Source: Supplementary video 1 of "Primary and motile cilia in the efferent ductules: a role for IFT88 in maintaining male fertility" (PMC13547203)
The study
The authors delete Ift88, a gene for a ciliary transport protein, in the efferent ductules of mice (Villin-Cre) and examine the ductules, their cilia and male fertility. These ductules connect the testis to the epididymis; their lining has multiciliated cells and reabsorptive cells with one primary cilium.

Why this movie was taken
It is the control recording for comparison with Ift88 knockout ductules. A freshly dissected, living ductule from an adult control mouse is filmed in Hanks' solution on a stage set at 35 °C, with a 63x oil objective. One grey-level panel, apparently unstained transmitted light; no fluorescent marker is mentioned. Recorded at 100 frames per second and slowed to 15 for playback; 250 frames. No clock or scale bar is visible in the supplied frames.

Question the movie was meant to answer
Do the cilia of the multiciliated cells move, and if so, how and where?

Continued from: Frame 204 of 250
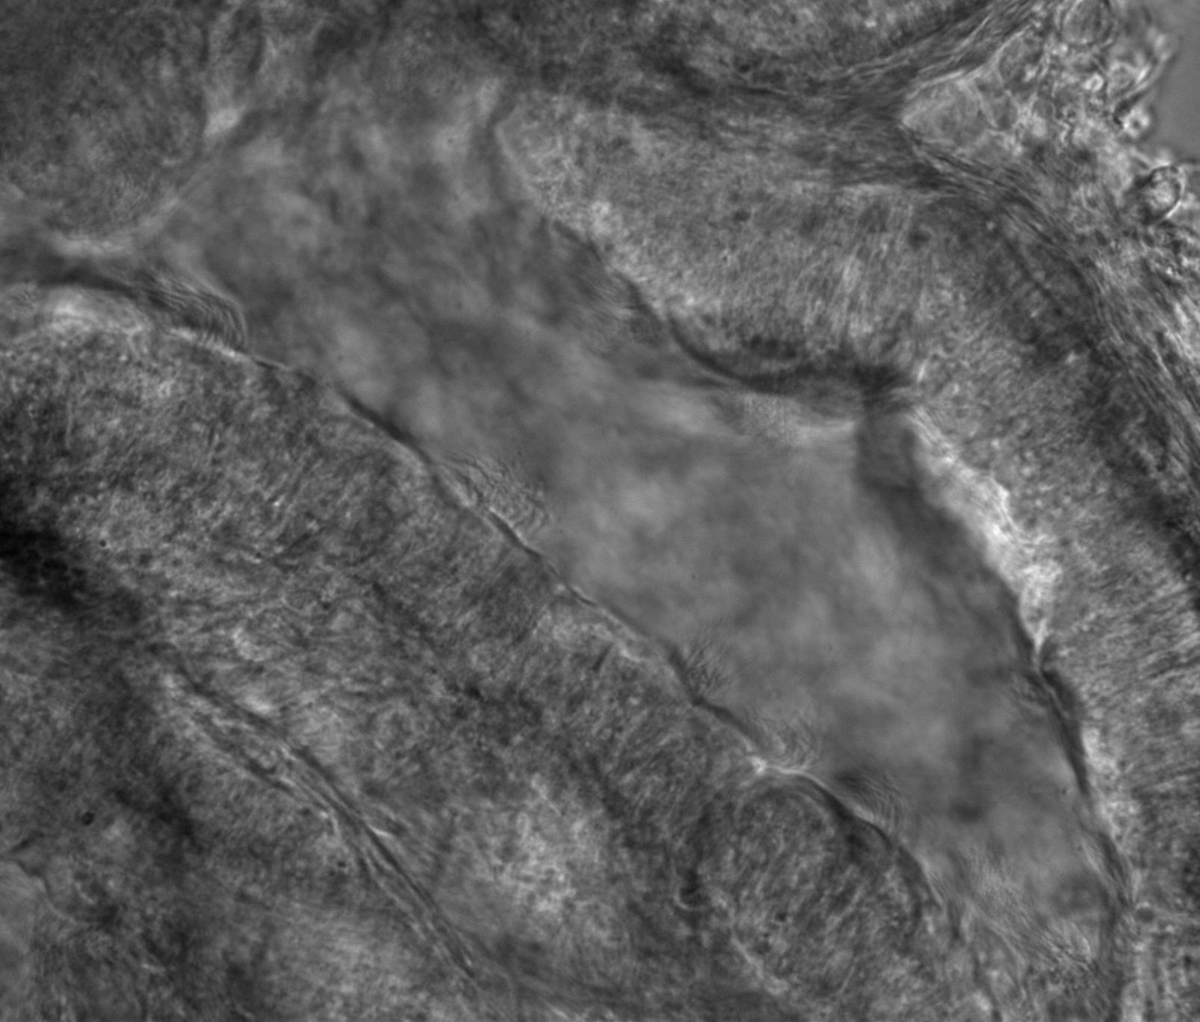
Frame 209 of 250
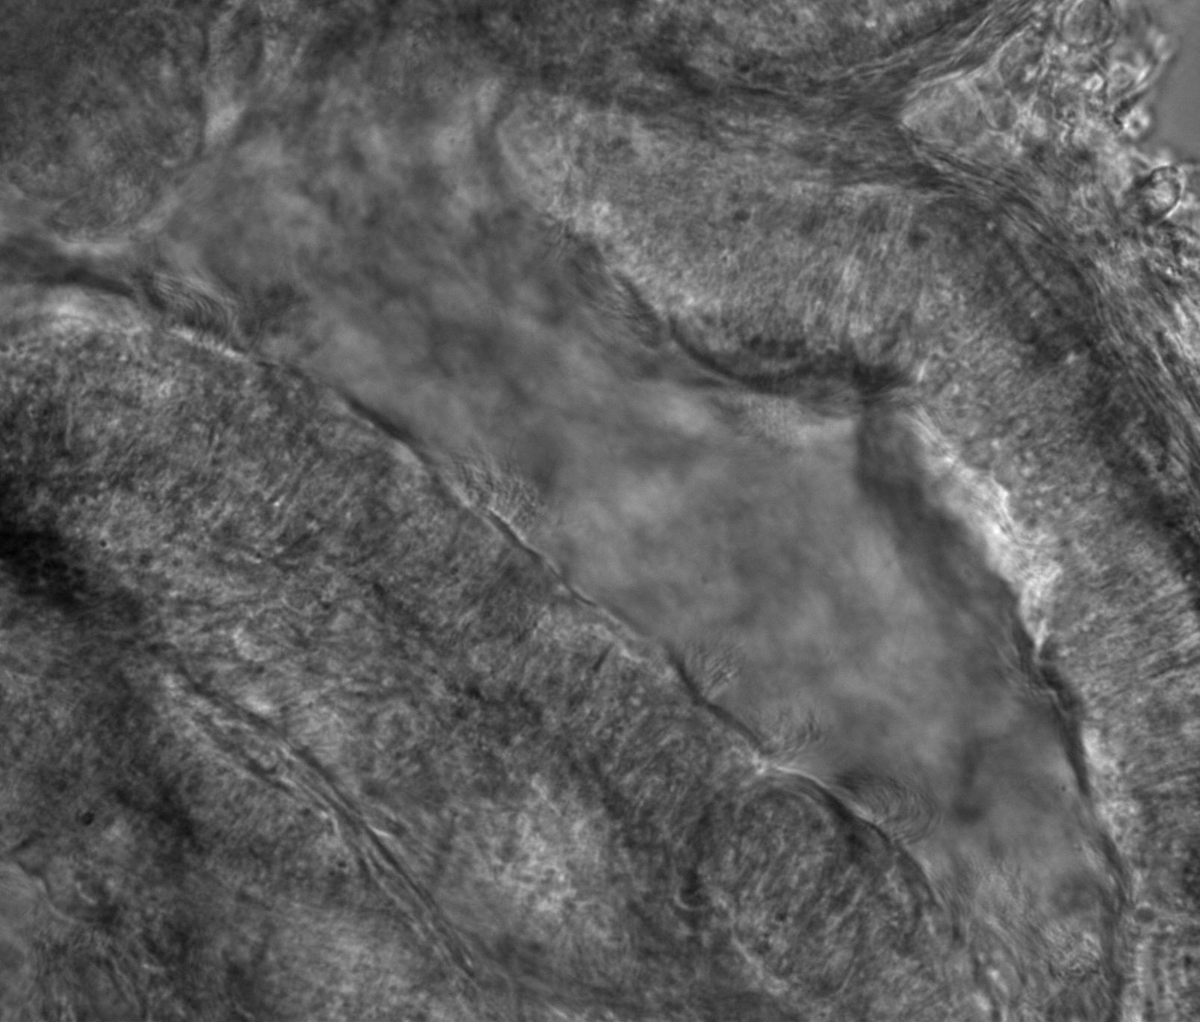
The multiciliated cells go through only part of a stroke in these 50 ms, and the 10 ms sampling shows it as a continuous bend. Beside the bulging fold, the cilia tighten their curl toward the fold end and bow low for about 30 ms, then stretch out over the fold side and start to lift, without yet standing as a fan. This is about a quarter of that cell's 200 ms cycle, the end of its slow curl and the start of its quick clearing, as expected if opposing dynein sets act in turn.

The fold tuft meanwhile passes from drawn-in to widely extended arcs, about half of its shorter beat. The splayed tuft goes from compact to splayed and leaning toward the fold end. Because these cells run at different rates, the order in which they rise here does not make a wave.

The dark speck above the splayed tuft moves toward the fold end by about an eighth of a tuft's width. It lies on the lumen side of the tuft, where its direction now matches the mid-lumen drift seen earlier. The epithelium stays still.

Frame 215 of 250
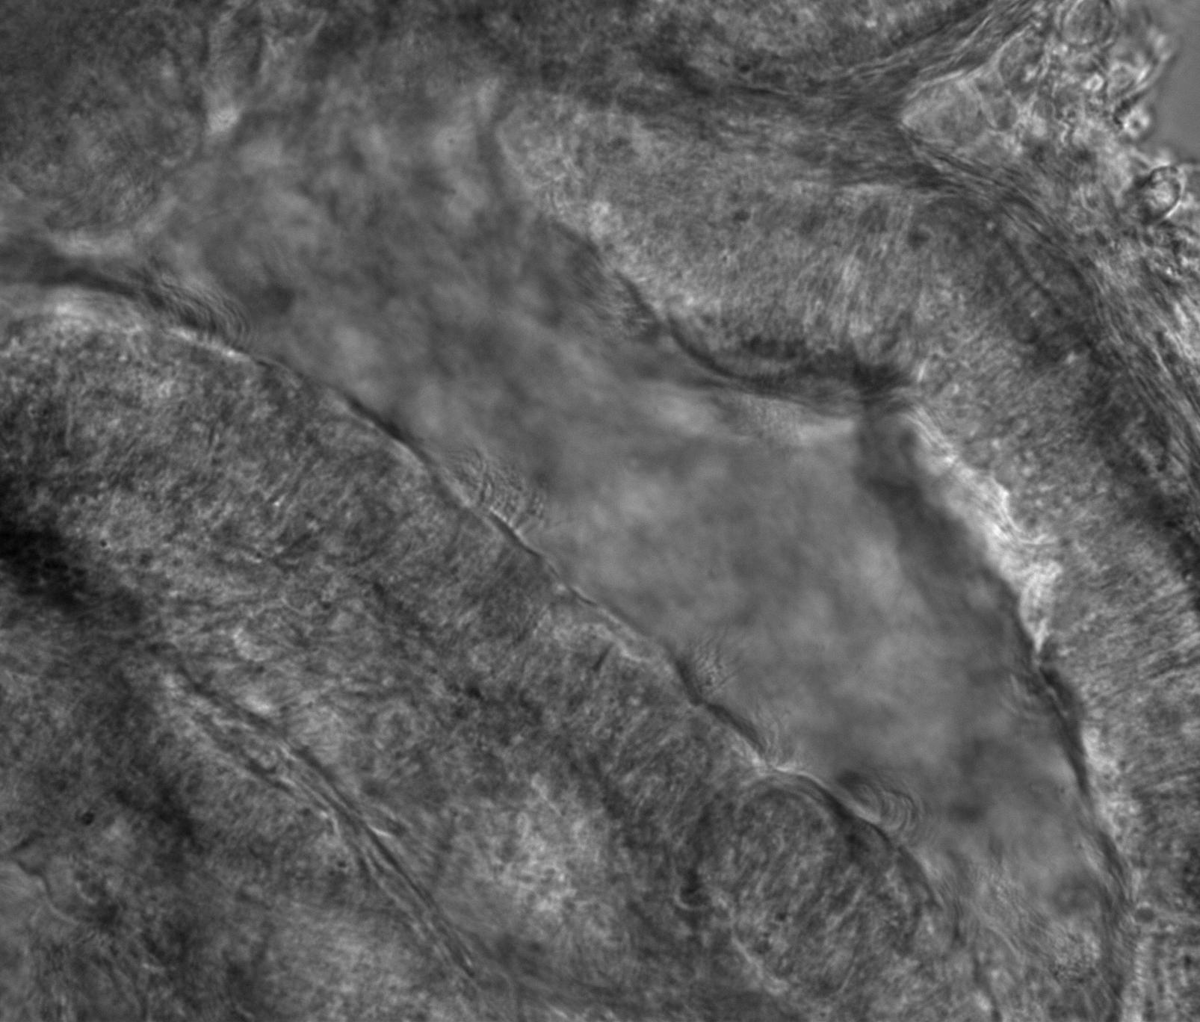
The multiciliated cell beside the fold now makes its quick swing. Its cilia lift off the fold side and stand upright within about 20 ms, then lean away from the fold, leaving that side almost empty for the remaining 40 ms. The slow curl that preceded it lasted several times longer, so the stroke is strongly asymmetric in this plane. If the fast swing is the power stroke, it would drive fluid away from the fold end near the wall, but that is a guess.

The tuft on the bulging fold draws in its extended arcs over about 30 ms and is opening them again by 60 ms, keeping its beat near 12 per second. Its neighbour's cycle takes more than twice as long, so neither cell can lead the other for more than a moment.

The splayed tuft goes from leaning to compact. The fringe opposite shifts outline and the epithelium stays still. The speck above the splayed tuft edges on toward the fold end, completing a curved path that fits a small eddy close to the cilia.

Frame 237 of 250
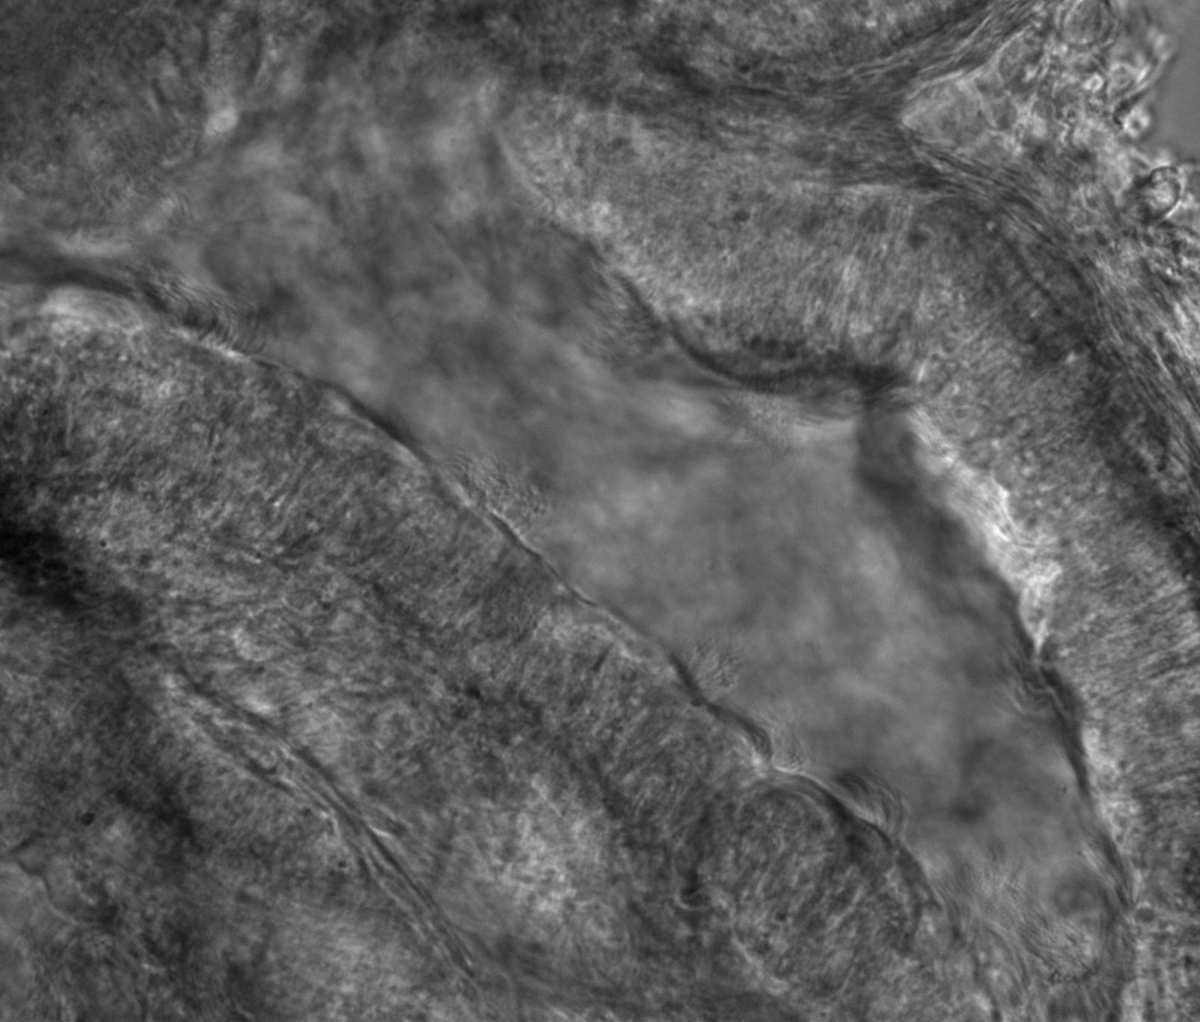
The multiciliated cell beside the bulging fold completes one full cycle in these 220 ms, not two. Its cilia start upright with the fold side empty, curl toward the fold end by about 70 ms, stretch low over the fold by 110–130 ms, reopen into a fan at 150 ms and clear that side again. The upright posture returns after 200 ms, about 5 cycles per second, closely matching the cycle before, so this cell has settled into a regular, single large sweep.

The fold tuft fits in nearly three beats, with extended arcs about every 80 ms, and the splayed tuft repeats near 90–100 ms. Neither suggests that dynein activity is slowing. The fold tuft and its neighbour pass through every pairing of postures, which argues against a locked phase.

The epithelium stays still. A bright speck farther from the fold drifts toward the fold end through mid-lumen, in the same direction as the early particles, so the drift probably persists. The dark speck above the splayed tuft fades as it moves the same way.

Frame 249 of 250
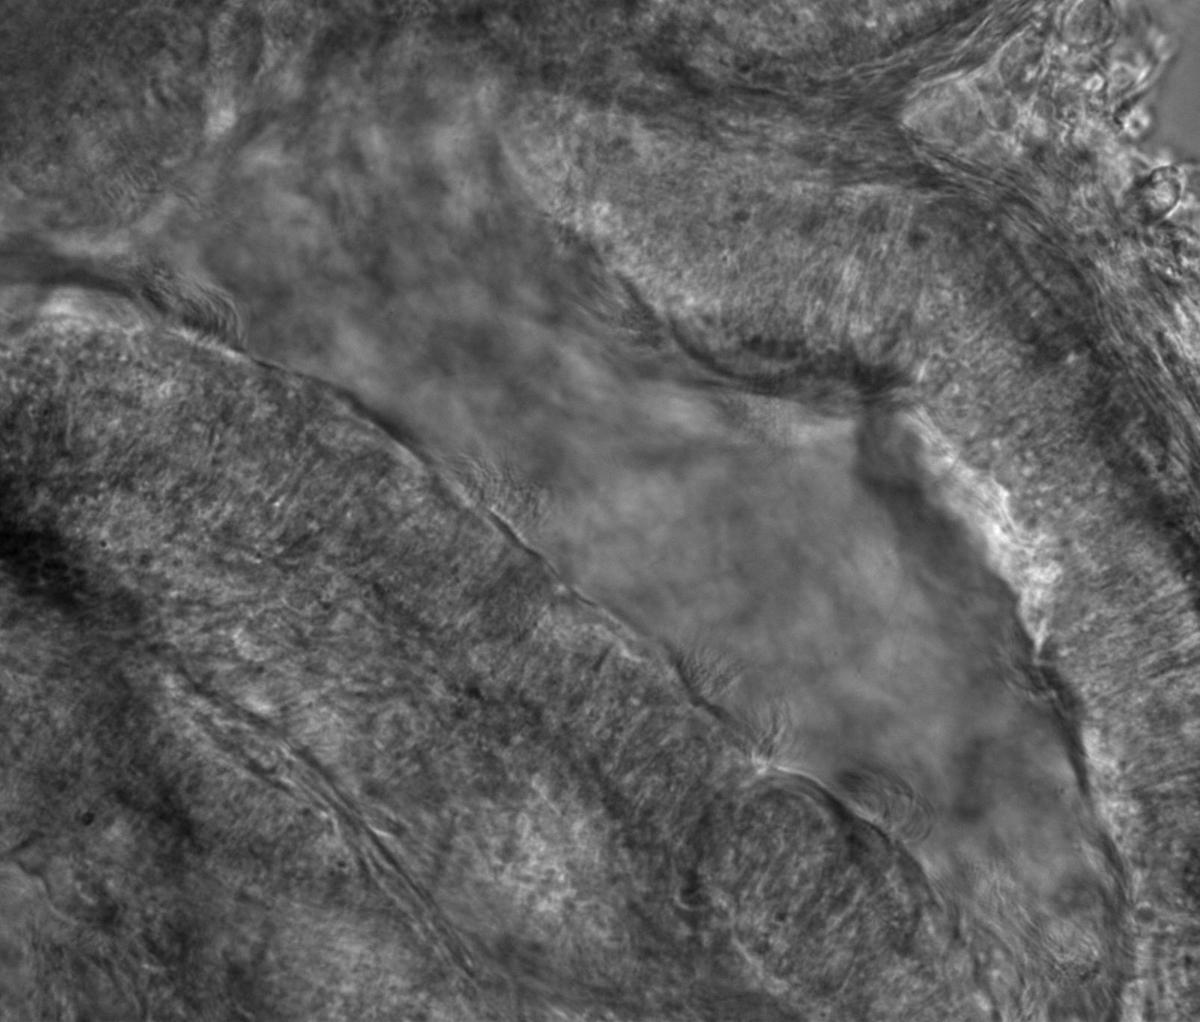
The multiciliated cells finish the recording still beating, each at its own steady rate. On the bulging fold, the open nested arcs return after about 80 ms, roughly 12 beats per second, and the splayed tuft repeats its lean in a slightly longer time.

Beside the fold, the cilia curl toward the fold end, lie low by about 80–100 ms and stand as an upright fan by 120 ms, again rising within 20–30 ms after a slower curl. The previous such rise came about 190 ms before, so this cell keeps to about five cycles per second. Its rise meets the fold tuft in a different part of its beat each time, so the two are not locked, and coupling across the border is probably weak.

The epithelium stays still, and specks are too faint here to add to the evidence for drift. This probable control therefore shows sustained beating in separate tufts that differ in rate and stroke shape, with at least one clearly asymmetric stroke. IFT88's part in it rests on comparison with the knockout.

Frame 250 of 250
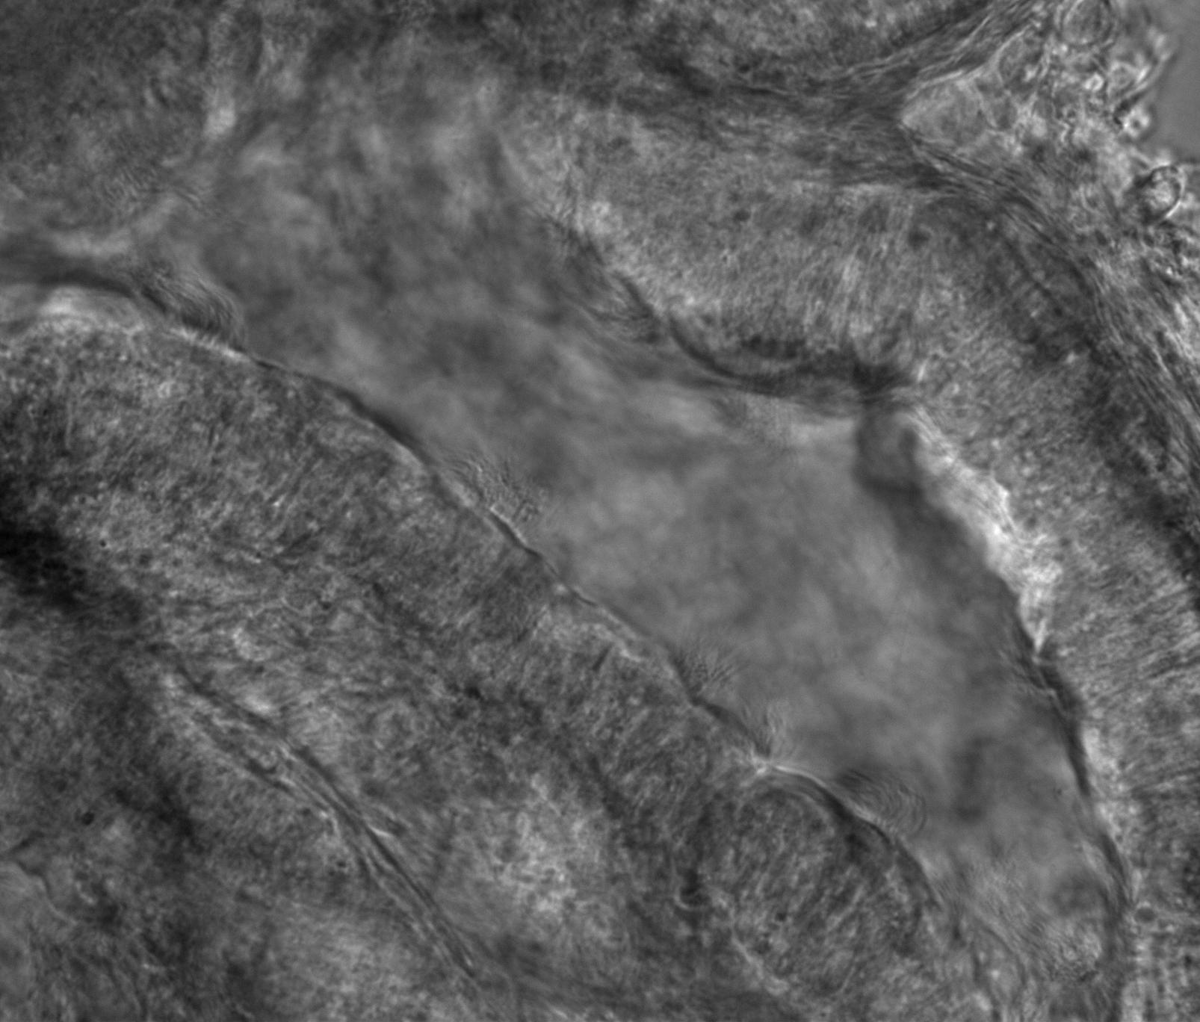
The multiciliated cells are still mid-stroke when the recording stops. These last 10 ms are about one-twentieth of a cycle for the tuft beside the bulging fold, but about an eighth of a beat for the tuft on it, and each changes posture only slightly. Beside the fold, the cilia remain raised and gather a little more upright, away from the fold, continuing the quick swing that has just cleared the fold side; the slow curl has not yet begun. On the fold, the nested arcs stay extended, and the splayed tuft stays spread. Such small steps fit bends that dyneins build gradually along the axoneme, though one step cannot refine any rate.

The epithelium stays still, and 10 ms is too short to test for flow. The power-stroke direction and the cause of the mid-lumen drift stay unresolved.

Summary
The efferent ductule's multiciliated cells beat dynein-driven motile cilia into the lumen, while the bare-looking borders between them presumably belong to reabsorptive cells. About 2.5 s of real time was recorded, and beating on both walls continues from the first frames to the last. Each tuft keeps its own rate: the tuft on the fold about 12 beats per second, the splayed tuft about 11, the tuft between them one full cycle about every 200 ms (5 per second), and tufts on the opposite wall roughly 6–14. Within its long cycle the slow cell first makes two unlike sweeps; from about 1.7 s it makes one large sweep, curling slowly toward the fold end and clearing that side in 20–30 ms. The epithelium does not contract, so cilia are the only visible motors. At least four tiny mid-lumen particles drift toward the fold end, mainly in the first 1.1 s, at about two to three and a half tuft widths per second. A speck just above the splayed tuft instead probably traces a small loop in about 1.8 s. In other mouse work, such beating mainly stirs fluid and keeps sperm suspended (PMC8834061). No recognisable sperm appeared here.

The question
The movie answers clearly that the cilia move, where, and at what rates. Frames 1–33 show tufts changing posture above a fixed apical border on both walls. Frames 107–151 show the slow cell repeating only after about 200 ms, and frames 190–250 show its asymmetric sweep. Frames 54–107 show several particles drifting one way, so fluid moves along the mid-lumen, but ciliary pumping is not separated from residual pressure. The power stroke and three-dimensional beat plane remain unresolved, and primary cilia are not resolved. Control genotype is probable. The companion recording, apparently the knockout, shows a lumen packed with rounded cells and no comparable rhythmic motion, though those cells may hide part of the border. One ductule of each cannot settle IFT88's role.

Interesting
1. Neighbouring multiciliated cells beat at different rates, about 5, 11 and 12 per second along one short stretch of wall, and the two faster ones slip by more than a full beat over the movie. Confidence in the difference is high; coupling across bare borders is probably too weak to lock them. Longer recordings in media of different viscosity would test this.

2. The tuft beside the fold alternates unlike sweeps, then settles into slow curls with a quick clearing swing away from the fold. This could be one set of cilia changing direction or two groups out of step. Confidence in the pattern is high, in the cause low. Faster three-dimensional imaging with basal-foot staining would help.

3. Mid-lumen particles drift toward the fold end, while a speck near the cilia circles, its outer side moving with the drift and its inner side against it. That is what stirring by a tuft beneath a current would look like. Confidence is moderate, since one speck traces the loop and it dims partway. Tracer beads in an unpressurised ductule, with the testis end marked and dynein inhibited as a control, would test it.

